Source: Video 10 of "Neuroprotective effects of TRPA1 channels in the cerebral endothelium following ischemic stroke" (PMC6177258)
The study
The authors use isolated mouse cerebral arteries and mice to test whether low oxygen affects TRPA1, a calcium-permeable channel in endothelial cells, and whether this matters for artery diameter and stroke damage.

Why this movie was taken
It is the normal-oxygen recording of a pair; the same field was also filmed in low oxygen (Video 11). A cerebral artery from a Tek:Gcamp6f mouse was cut open and pinned flat, endothelium facing up. Only endothelial cells express the calcium sensor GCaMP6f (greyscale, brighter when calcium rises). The artery was superfused with 37°C saline gassed with 21% O2, containing CPA (empties the internal ER calcium stores) and EGTA-AM (a chelator inside cells that limits calcium spread). Single panel, 60x objective; printed clock 00:00 to 00:29, read as about 29 s. No scale bar; the recorded field was 512 × 512 pixels at 0.27 µm, about 138 µm wide if uncropped.

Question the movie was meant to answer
In normal oxygen, with ER stores emptied, does calcium change in the endothelial cells, and if so where, how often and how far does it spread?

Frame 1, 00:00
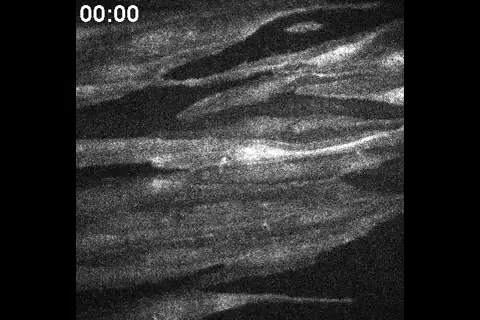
The endothelium lines the artery as a sheet of thin, elongated cells, normally aligned with blood flow, and here GCaMP6f fills many overlapping spindles with tapering ends. These cells use calcium to control vessel diameter. In other work on cerebral arteries, brief calcium entry through TRPA1, often where endothelial projections approach the smooth muscle, opens calcium-activated potassium channels; the resulting hyperpolarization passes to the muscle and relaxes it.

CPA blocks the ER calcium pump, so the stores leak empty and store-release signals should largely disappear. Remaining local flashes would then most likely be entry across the plasma membrane, although store depletion can itself open entry channels. EGTA-AM should capture calcium before it spreads far, keeping each flash near its source. This recording sets the normal-oxygen level of such activity.

At this moment most cells show a dim, diffuse signal, consistent with low cytosolic calcium. One central spindle is much brighter along its body and tapered end, and a few cells have smaller bright patches. These could be raised calcium, more sensor or thicker cytoplasm around a nucleus; one frame cannot separate them. The dark gaps are probably cells with little sensor, lost endothelium or tissue out of focus, so they need not mean low calcium.

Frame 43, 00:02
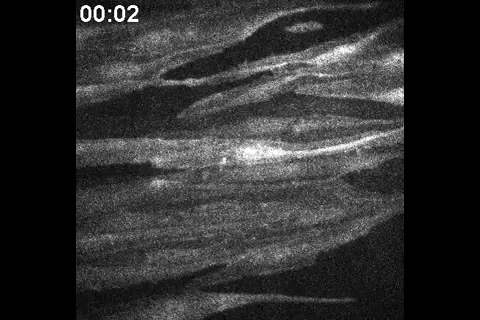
Two endothelial cells facing each other across the upper dark gap probably let calcium in briefly during these two seconds. On the margin of the cell below the gap, GCaMP6f signal rises by about a third within the first second, over roughly 7 by 4 µm, and is nearly back to its starting level by the end. On the opposite margin a smaller rise, about a quarter, peaks slightly later and also fades. Neither spreads along its cell. With the stores emptied, a few membrane channels opening and closing would do this, with EGTA-AM keeping each rise local.

A patch in the lowest cell and the one below the central cell start brighter and decline over the same time, perhaps the tails of earlier entry.

The central spindle keeps its bright body and tapered end, so it is not showing a short transient; more sensor, thicker cytoplasm or steadily raised calcium remain possible. The small spot beside it keeps nearly the same brightness, so a general focus shift would not explain local rises of this size. It is probably a fixed structure. No wave crosses the sheet.

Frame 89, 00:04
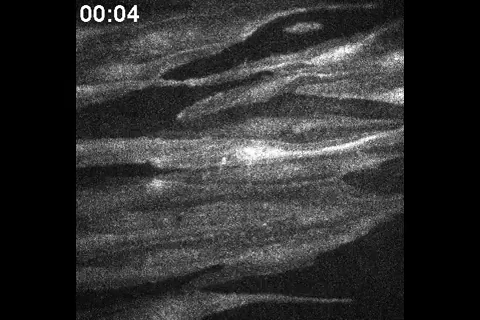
The long central cell produces a clear, brief calcium rise on its lower margin, where it borders a dark gap. The GCaMP6f signal there climbs by about half within roughly half a second around clock 3, over only 5 by 3 µm, and is mostly gone within the next half second, while the rest of the cell stays unchanged. With the stores emptied, clustered membrane channels opening and closing is the best explanation, with EGTA-AM and the calcium pumps ending it locally.

A second entry site probably opens late in the interval at the tapered tip of the spindle bordering the dark gap above the central cell. The tip brightens by about half, and a weaker rise trails back along that cell's margin, as calcium diffusing from the tip would do. The patch below the central cell also brightens by about a third.

Tissue movement through focus does not account for these changes: the small spot beside the central spindle and the spot in the cell above it stay nearly constant, so that spot is more likely a static structure. No wave crosses the sheet.

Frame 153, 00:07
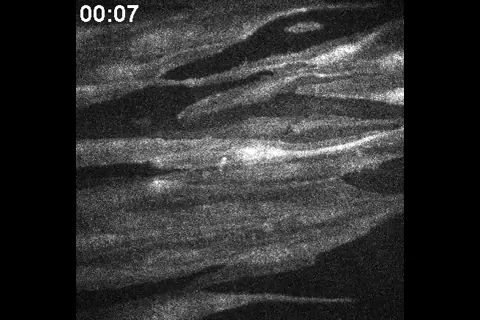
The tapered spindle keeps calcium raised at its tip for about three seconds, then begins to recover. Its GCaMP6f signal stays about half above the resting level until clock 7 and has lost more than half of that rise by the end. A second point on the same cell's upper margin, about 17–20 µm from the tip, brightens early and fades too. Repeated channel opening at the tip would hold calcium up this way, and some calcium may reach the margin despite EGTA-AM.

A new site switches on in the broad sheet below the central spindle. Around clock 6 a streak-like point brightens by about half within half a second, over 3 µm, and stays raised while the cell around it stays dim. The lower margin of the central cell flashes again at about the same time, which suggests the same group of channels reopening.

At the end, a diffuse patch of signal emerges in the dark gap above the left part of the central cell, so the gap probably holds a dim, sensor-bearing cell. The fixed spots near the spindle do not brighten with any of these sites, which argues against movement through focus.

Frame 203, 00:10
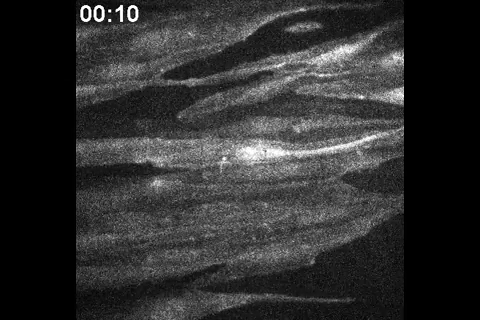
One endothelial cell in the broad sheet below the central spindle lets calcium in at a single small site, now at its strongest. The GCaMP6f spot, already raised as the interval opens, dips and then climbs to a second peak early in second 8, about 80% above rest. It fades over the next one to two seconds. It stays only about 3.5 µm across, and the cell and its neighbours do not brighten.

Other sites are active too. The lower margin of the central cell flashes twice more, each time for under a second. Late in second 9 a point about 2 µm wide begins to brighten on the thin lower edge of a cell above the central spindle. The patch in the dark gap rises by nearly half early on and then holds, so it gains support as calcium in a dim cell. Meanwhile the patch below the central cell and the tapered tip fade.

With the stores emptied, membrane channels opening and closing in several cells fit best, with EGTA-AM keeping each rise local. The steadier structures do not rise and fall with them. The movie cannot say whether the channels are TRPA1.

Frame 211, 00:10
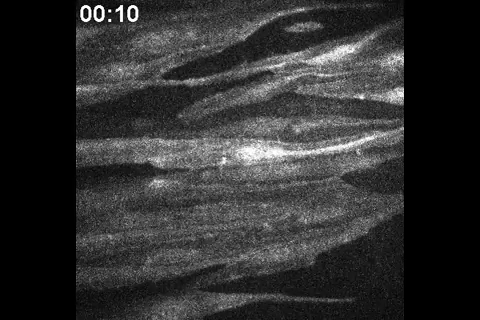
A cell above the central spindle keeps admitting calcium at the small site that opened on its thin lower edge, and the GCaMP6f signal there climbs further over these few tenths of a second. The rest of that cell stays unchanged. A steady climb rather than a flash suggests channels opening repeatedly or in growing number, faster than EGTA-AM and the pumps can clear the ion.

The site in the broad sheet also brightens again, by roughly a sixth, at the same place as the second-8 event, and is still raised at the end. That favours the same channels reopening, although this rise is small. At the lower border of the broad sheet another point about 3 µm wide flares, while the flash on the lower margin of the central cell dies away.

The speck beside the central spindle changes outline slightly but keeps its brightness, as a fixed structure would. No wave crosses the sheet: the activity stays confined to separate points in cells that are otherwise at rest.

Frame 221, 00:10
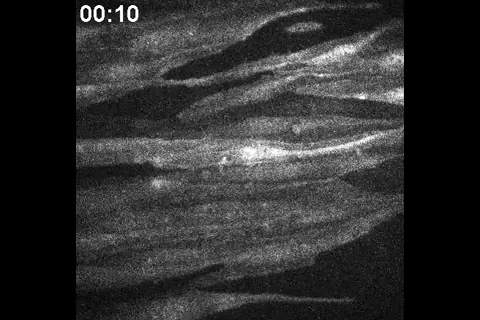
Calcium entry at the thin lower edge of the cell above the central spindle strengthens sharply over this half-second. The GCaMP6f signal climbs to about 70–80% above its resting level before easing slightly, and the bright point widens from about 2 µm toward 5 µm along the edge. The rest of that cell and its neighbours stay unchanged. A signal that grows and widens at one fixed place fits more channels opening together at a membrane site, with EGTA-AM and the calcium pumps limiting how far the ion travels.

The site in the broad sheet stays slightly raised for most of the interval and then weakens, and the point at the sheet's lower border holds before it begins to fade. Each looks like a smaller, briefer version of the same process.

The spot in the cell just above the central spindle flickers only within the noise, so it behaves as a fixed structure. No calcium wave crosses the sheet and no cell brightens as a whole.

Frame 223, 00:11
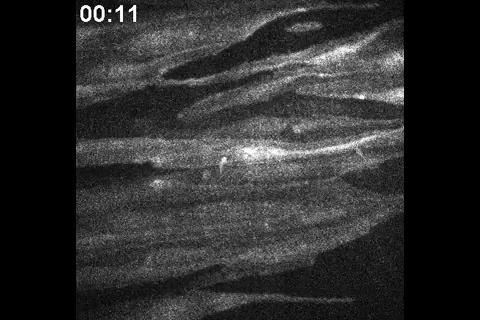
The endothelium shows no new calcium event over this tenth of a second, but the site on the thin lower edge of the cell above the central spindle stays open. Its GCaMP6f signal remains more than half above the resting level while the tissue as a whole changes slightly in focus. All cells lose a little brightness and sharpness together, which calcium entering separate cells would not do.

The change in depth reveals some fine structure. The speck beside the central spindle resolves as a bright head with a thin tail, roughly 7 µm long in all, reaching toward the broad sheet below, and a short, thin strand appears beneath the spindle's tapered arm. The tail is more likely a fine endothelial process or membrane fold than spreading calcium. It might be a projection toward the smooth muscle, but this view cannot show that.

The sites in the broad sheet and at its lower border are near their resting level, so channels there are probably mostly closed.

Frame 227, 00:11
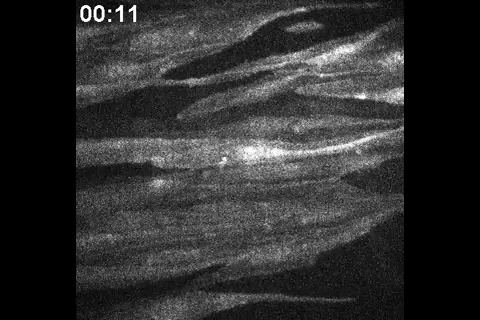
Calcium entry continues on the thin lower edge of the cell above the central spindle, where the GCaMP6f signal regains about a tenth over this fraction of a second and stays far above its resting level. The gain is larger than the small brightening of the whole field as focus returns, so at least part of it probably reports calcium.

Elsewhere the fine structures that had just appeared drop out of view. The speck beside the central spindle loses most of its tail, leaving a compact head, and the strand beneath the tapered arm shrinks to a faint dot. A process would hardly retract this fast, so the tissue has most likely moved back to its earlier depth. This supports reading the tail and strand as fixed processes or membrane folds.

The site in the broad sheet dips and recovers with the field, so this change says little about channels there. No wave or whole-cell rise appears.

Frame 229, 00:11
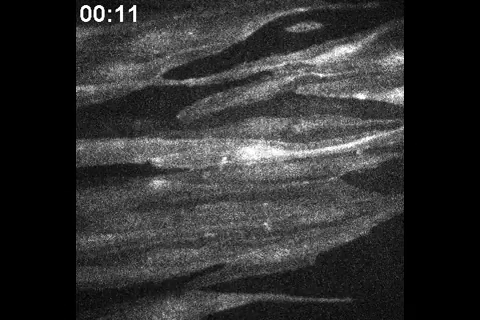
The broad sheet's small site brightens again while the entry site on the thin lower edge of the cell above the central spindle stays open. By the end of this tenth of a second, a faint trace in the sheet has become a distinct, slightly elongated GCaMP6f spot about 3–4 µm long, roughly a quarter brighter. A weaker point also sharpens about 10 µm away, toward the central spindle, with no raised signal joining the two.

Both readings probably apply. The whole field brightens by about 4% and the fixed weaker point by about a tenth, so the tissue has come back into sharper focus. The sheet site gains more than either, which leaves room for channels reopening there, with EGTA-AM keeping the calcium local. Fading of this spot while the weaker point stays visible would favour calcium entry.

The edge site also gains slightly. The speck beside the central spindle brightens only a little, and no cell brightens as a whole.

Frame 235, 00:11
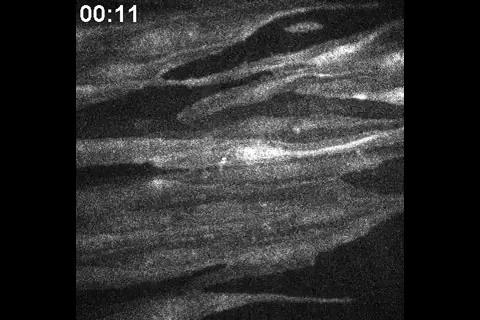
The small site in the broad sheet loses its calcium signal without spreading, and this time the fade is its own. Over about 0.3 s, its elongated GCaMP6f spot weakens step by step by nearly a fifth, while the fixed point about 10 µm away keeps almost the same brightness and the field as a whole dims by only about 3%. That is the outcome I said would favour calcium entry: channels closing, with EGTA-AM and the membrane pumps clearing the ion. The sensor's own decay makes this a fast fall, and the signal is small, so confidence stays moderate.

Entry continues on the thin lower edge of the cell above the central spindle, which holds nearly twice its resting signal throughout. The speck beside the spindle regains a short tail and the spot in the cell above becomes more compact, so small depth movements go on, but neither changes much in brightness. No neighbouring cell brightens as a whole.

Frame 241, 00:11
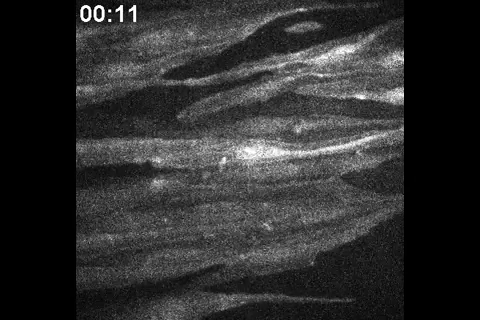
The broad sheet's site brightens again with the same slanted shape and position it had before it faded. Over a few tenths of a second its GCaMP6f signal recovers by about a sixth, to a streak 3–4 µm long, without spreading. The fixed point nearby becomes slightly weaker over the same time, so a shared shift in focus explains the recovery poorly. The streak itself is probably a fixed fine process or fold, since its faint outline never disappears, and channels on or beside it probably reopen. A process like this could be one that reaches toward the smooth muscle, but that is a guess.

The point on the thin lower edge of the cell above the central spindle stays near twice its resting signal, easing slightly at the end as the whole field softens. The speck beside the spindle shows its tail and keeps its brightness. The central spindle stays bright, and no cell or neighbour shows a whole-cell rise.

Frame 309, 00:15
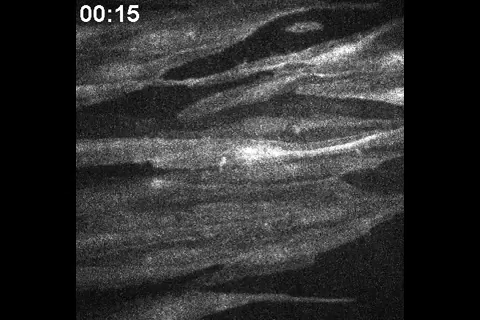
The cell above the central spindle keeps calcium high at the point on its thin lower edge for nearly three seconds, then briefly lets it fall. The GCaMP6f signal there creeps up to about twice its resting level, the point widens to about 6 µm, and around clock 15 it loses about half of its rise within half a second. Channels at a steadily active site closing together would do this, with EGTA-AM and calcium pumps clearing what remains. Tissue movement is a poor explanation, because over this step almost nothing else in the field changes.

The site in the broad sheet goes quiet early, then flares weakly for about half a second around clock 14 at the same place, so it is still able to open. The lower margin of the long central cell is raised modestly for more than a second and then returns to rest.

A stretch of the sheet's lower border dims early, just as the field softens, so movement of the edge could explain that loss. No wave or whole-cell rise appears.

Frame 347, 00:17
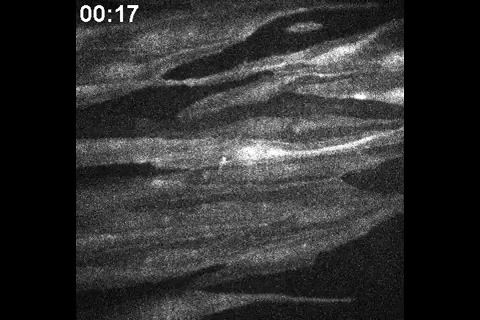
Calcium entry resumes on the thin lower edge of the cell above the central spindle. Its GCaMP6f signal returns at the same place over about half a second, to a point roughly 5 µm long, and stays near twice the resting level without spreading. A brief partial closing followed by reopening fits better than a fixed thick spot, because the edge was dim for the first nine seconds and nearby structures do not change with it.

The main new event is on the lower margin of the long central cell. Late in second 16 its signal rises by about half within half a second, over about 4 by 2 µm, and stays raised to the end. This is the place that flashed several times before, so the same cluster of channels has probably reopened, now for longer. The rest of the central cell does not follow.

The broad sheet's site is quiet, and the patch below the central cell is flatter and dimmer than at the start of the movie. No wave or whole-cell rise appears.

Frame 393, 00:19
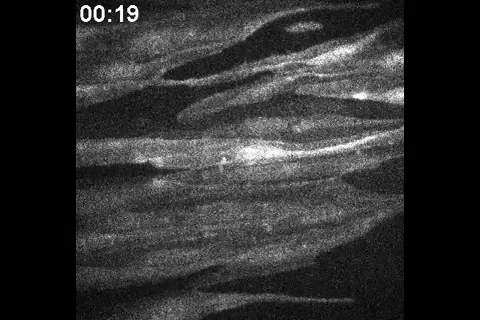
Three separate sites now hold calcium high at once. The lower margin of the long central cell stays about 50–60% above rest, and the raised GCaMP6f signal lengthens along that margin to about 6 µm, with a fainter rise around it. Sustained channel opening would supply calcium faster than EGTA-AM and the pumps remove it, so it reaches a little further before being cleared.

The point on the thin lower edge of the cell above the spindle stays near twice its resting signal, with one shallow dip around the start of second 18. The broad sheet's site switches on again at about the same time, brightening by nearly half within a few tenths of a second and then holding. The dip and the rise are in unlinked cells and need no common cause; the fixed spots near the spindle stay steady.

A tiny, sharp dot in the dark gap above the spindle appears in a single view, with no trace about 0.1 s later. GCaMP6f would usually leave a fading tail, so a detector artefact or passing particle is likelier than calcium.

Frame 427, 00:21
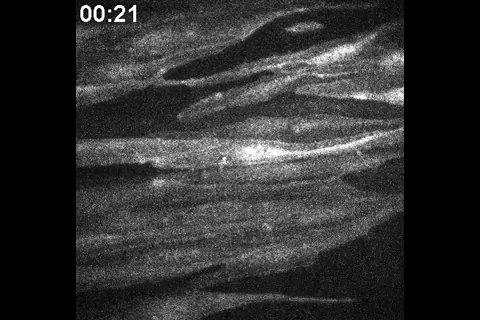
Several endothelial cells show confined calcium rises over these 1.5 s. The site in the broad sheet reaches a peak about three quarters above rest in second 20 and stays raised, keeping its slanted shape and a width under 4 µm. The cell at the pointed end of the upper dark gap brightens over about a second at a spot about 4 µm across, by roughly a third. The tapered spindle develops a GCaMP6f spot on its upper margin late in the interval, at the place that was raised earlier with its tip; this time the tip hardly changes, so the entry is probably at the margin itself.

The point on the thin lower edge of the cell above the central spindle loses nearly half of its rise early in second 20 and recovers within about a second. The lower margin of the central cell stays raised but unsteady.

The sites rise and fall at different times while the spots near the spindle keep their brightness, so channels opening independently in separate cells fit better than a depth shift. EGTA-AM keeps the rises apart, and no wave forms.

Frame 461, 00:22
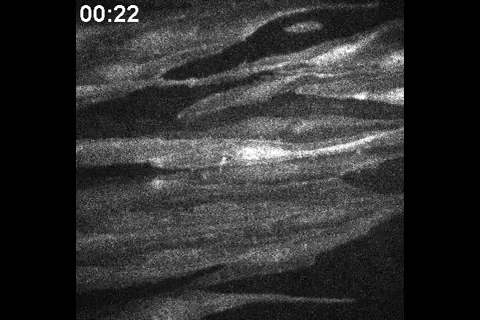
Calcium entry ends at several sites at once in time but not in step. The spot on the upper margin of the tapered spindle weakens within about half a second and is near rest by the end, without spreading along the cell. The site in the broad sheet holds a little longer, then fades to its resting outline over about a second. The spot at the pointed end of the upper dark gap also declines, and the lower margin of the long central cell loses most of its rise. Channels closing, with EGTA-AM and the calcium pumps clearing the ion, would produce these local GCaMP6f losses.

The point on the thin lower edge of the cell above the spindle does not fade: it stays near twice its resting signal. One site remaining open while the others close fits independent groups of channels better than a tilt of the tissue, and the fixed speck beside the spindle barely changes in brightness.

The central spindle keeps its bright body, and no wave or whole-cell rise appears.

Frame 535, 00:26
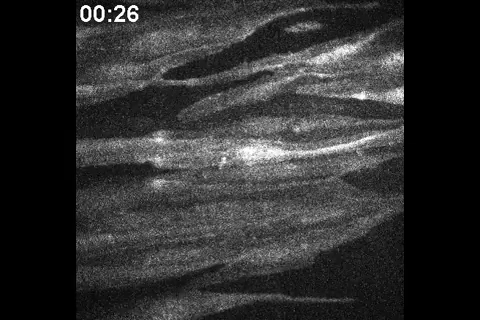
A large, confined calcium rise begins at the upper margin of the long central cell. Late in second 25 a GCaMP6f spot about 3 µm across appears first in the dim strip just beyond the margin, probably a thin overlapping cell or process. It more than doubles the strip's signal within about half a second. The margin itself reaches half its rise about half a second after the strip, and the bright area broadens to roughly 7 by 5 µm. The body of the central cell does not brighten. With the stores emptied, clustered membrane channels opening there would fit, with calcium spreading only a few micrometres in the presence of EGTA-AM; the channel is not identified.

Smaller rises come before it. The broad sheet's site flares for about half a second around clock 24, the tapered spindle's tip brightens briefly around clock 24–25, and the spot on its upper margin returns weakly near the end of second 25. The point on the thin lower edge of the cell above the central spindle stays near twice its resting signal. The tailed speck hardly changes, so focus explains little of this. No wave crosses the sheet.

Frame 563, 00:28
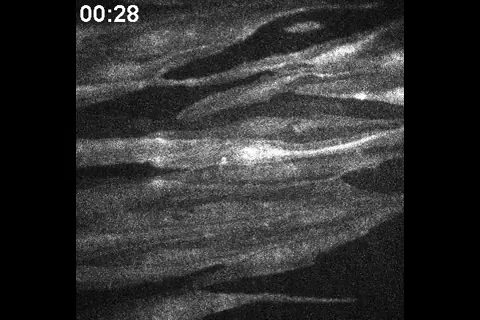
The calcium rise at the upper margin of the long central cell peaks and begins to fade in place. The GCaMP6f signal on the margin is highest at about clock 27, stays close to that for over half a second, then falls. The dim strip beyond the margin, which brightened first, has lost about half of its rise by clock 28, while the margin keeps about two thirds of its own. Channels probably opened in or near the strip and then closed, with EGTA-AM and calcium pumps clearing the ion and the sensor lagging behind.

The signal never travels along the cell, as expected with emptied stores and a chelator. The tailed speck and the patch below keep nearly the same brightness, so movement adds little to this fade.

It is the largest brief event so far, but not the only one. The point on the thin lower edge of the cell above the central spindle remains near twice its resting signal, and a small point on the lower border of the broad sheet flickers up by about a fifth late in second 27. The channel is unidentified.

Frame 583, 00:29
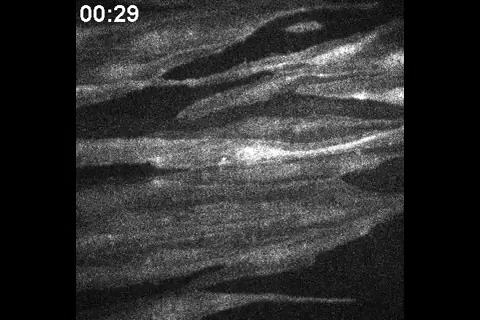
The calcium rise at the upper margin of the long central cell almost finishes its decay, so that cell returns close to rest. The GCaMP6f signal falls to about a tenth of its peak rise over one second, fastest in the first half. The patches below stay visible and the nearby speck keeps its brightness during this loss, so a focus shift explains it poorly. Channels have most likely closed, with EGTA-AM and calcium pumps clearing the last of the ion. From first rise to near baseline the event takes a little over 3 s, with about 2.2 s above half its peak, and it never leaves its site.

As this site closes, another opens. A point about 4 by 2 µm on the lower border of the broad sheet brightens by about a third in the last half second. The point on the thin lower edge of the cell above the central spindle also stays near twice its resting signal, so that entry has not ended.

Entry after store emptying is therefore local but not rare in this field. Whether TRPA1 carries it needs a channel blocker or knockout.

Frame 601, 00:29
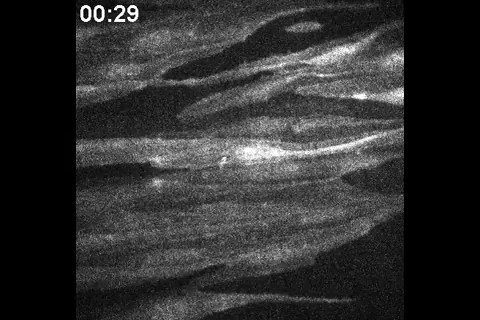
The endothelium ends the recording with two entry sites still active in otherwise quiet cells. The point on the lower border of the broad sheet brightens to about half above its earlier level, then begins to fall, without spreading beyond about 4 µm. The point on the thin lower edge of the cell above the central spindle stays near twice its resting signal, as it has for most of the last 20 s. A transient site and a nearly continuous one in the same field suggest that channel groups differ in how long they stay open, or in how many channels take part.

The site at the upper margin of the long central cell is back near the margin's own brightness, so its channels have probably not reopened.

The spot in the cell above the spindle blurs and sharpens again but keeps its overall brightness. It now looks like the blunt tip of a thin, elongated profile, probably an overlapping endothelial process. The nearby speck regains its tail; small depth movements explain both. No wave or whole-cell rise appears.

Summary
Endothelial cells line the artery as thin, overlapping spindles that use calcium to set vessel diameter. In other work on cerebral arteries, TRPA1 entry opens potassium channels, hyperpolarizing the endothelium and relaxing the muscle (PMC8151290, PMC9922848). Here CPA should empty the ER stores, so local flashes most likely report entry across the plasma membrane, and EGTA-AM should keep them small.

Most of each cell's area stayed dim and steady for about 30 s, without a wave or whole-cell rise, yet about a dozen small sites brightened. They rose by about a third to a doubling and stayed within about 2–9 µm. The central cell's lower margin and the broad sheet fired repeatedly; the tapered spindle's tip held a rise from about clock 4 to 7. One cell's thin lower edge lit up late in second 9 and stayed active to the end. The largest brief event, at the upper margin of the long central cell, ran from late second 25 to about 29.

The tissue did change focus slightly, mainly around clock 11, but fixed spots varied by only about 5–6%, so focus does not explain the larger rises.

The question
The movie answers most of it. In normal oxygen with emptied stores, calcium does change, at scattered points in many cells, most often on margins and tips. Brief flashes last from under a second to about 3 s; other sites stay raised for several seconds, and one for about 20 s. None crosses its cell.

The count is approximate: weak rises on thin edges could be movement, and events below the noise are missed. The channel is not identified; store-operated entry is possible, and a blocker or knockout is needed. In the paired low-oxygen recording, the same threshold picks out about twice as many sites (33 against 16), in line with the reported hypoxic increase in TRPA1 events (PMC8151290). Focus and framing differ slightly between the two, so this is only a rough comparison.

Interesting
1. The point on one cell's thin lower edge is flat for nine seconds, then rises, widens from about 2 to 6 µm and stays near double, with partial dips around clock 15 and 20. It is probably a nearly continuous entry site (moderate-to-high confidence): the point is absent from the low-oxygen recording, where the fixed speck remains. Removing external calcium, then adding a TRPA1 blocker, would test this.

2. The broad sheet's site brightens repeatedly on the same faint streak, probably a fine process. Channels clustered at a projection toward the muscle would explain a recurring site, but that is a guess. Imaging holes in the elastic lamina beneath it, followed by electron microscopy, could show where the process ends.

3. The central spindle keeps its body and tapered arm brighter than its neighbours throughout. The persistence is clear; its cause is not. The cell may hold more sensor, thicker cytoplasm or steadily raised calcium. Normalizing to a co-expressed reference protein, then measuring minimum and maximum sensor signals, would test this.

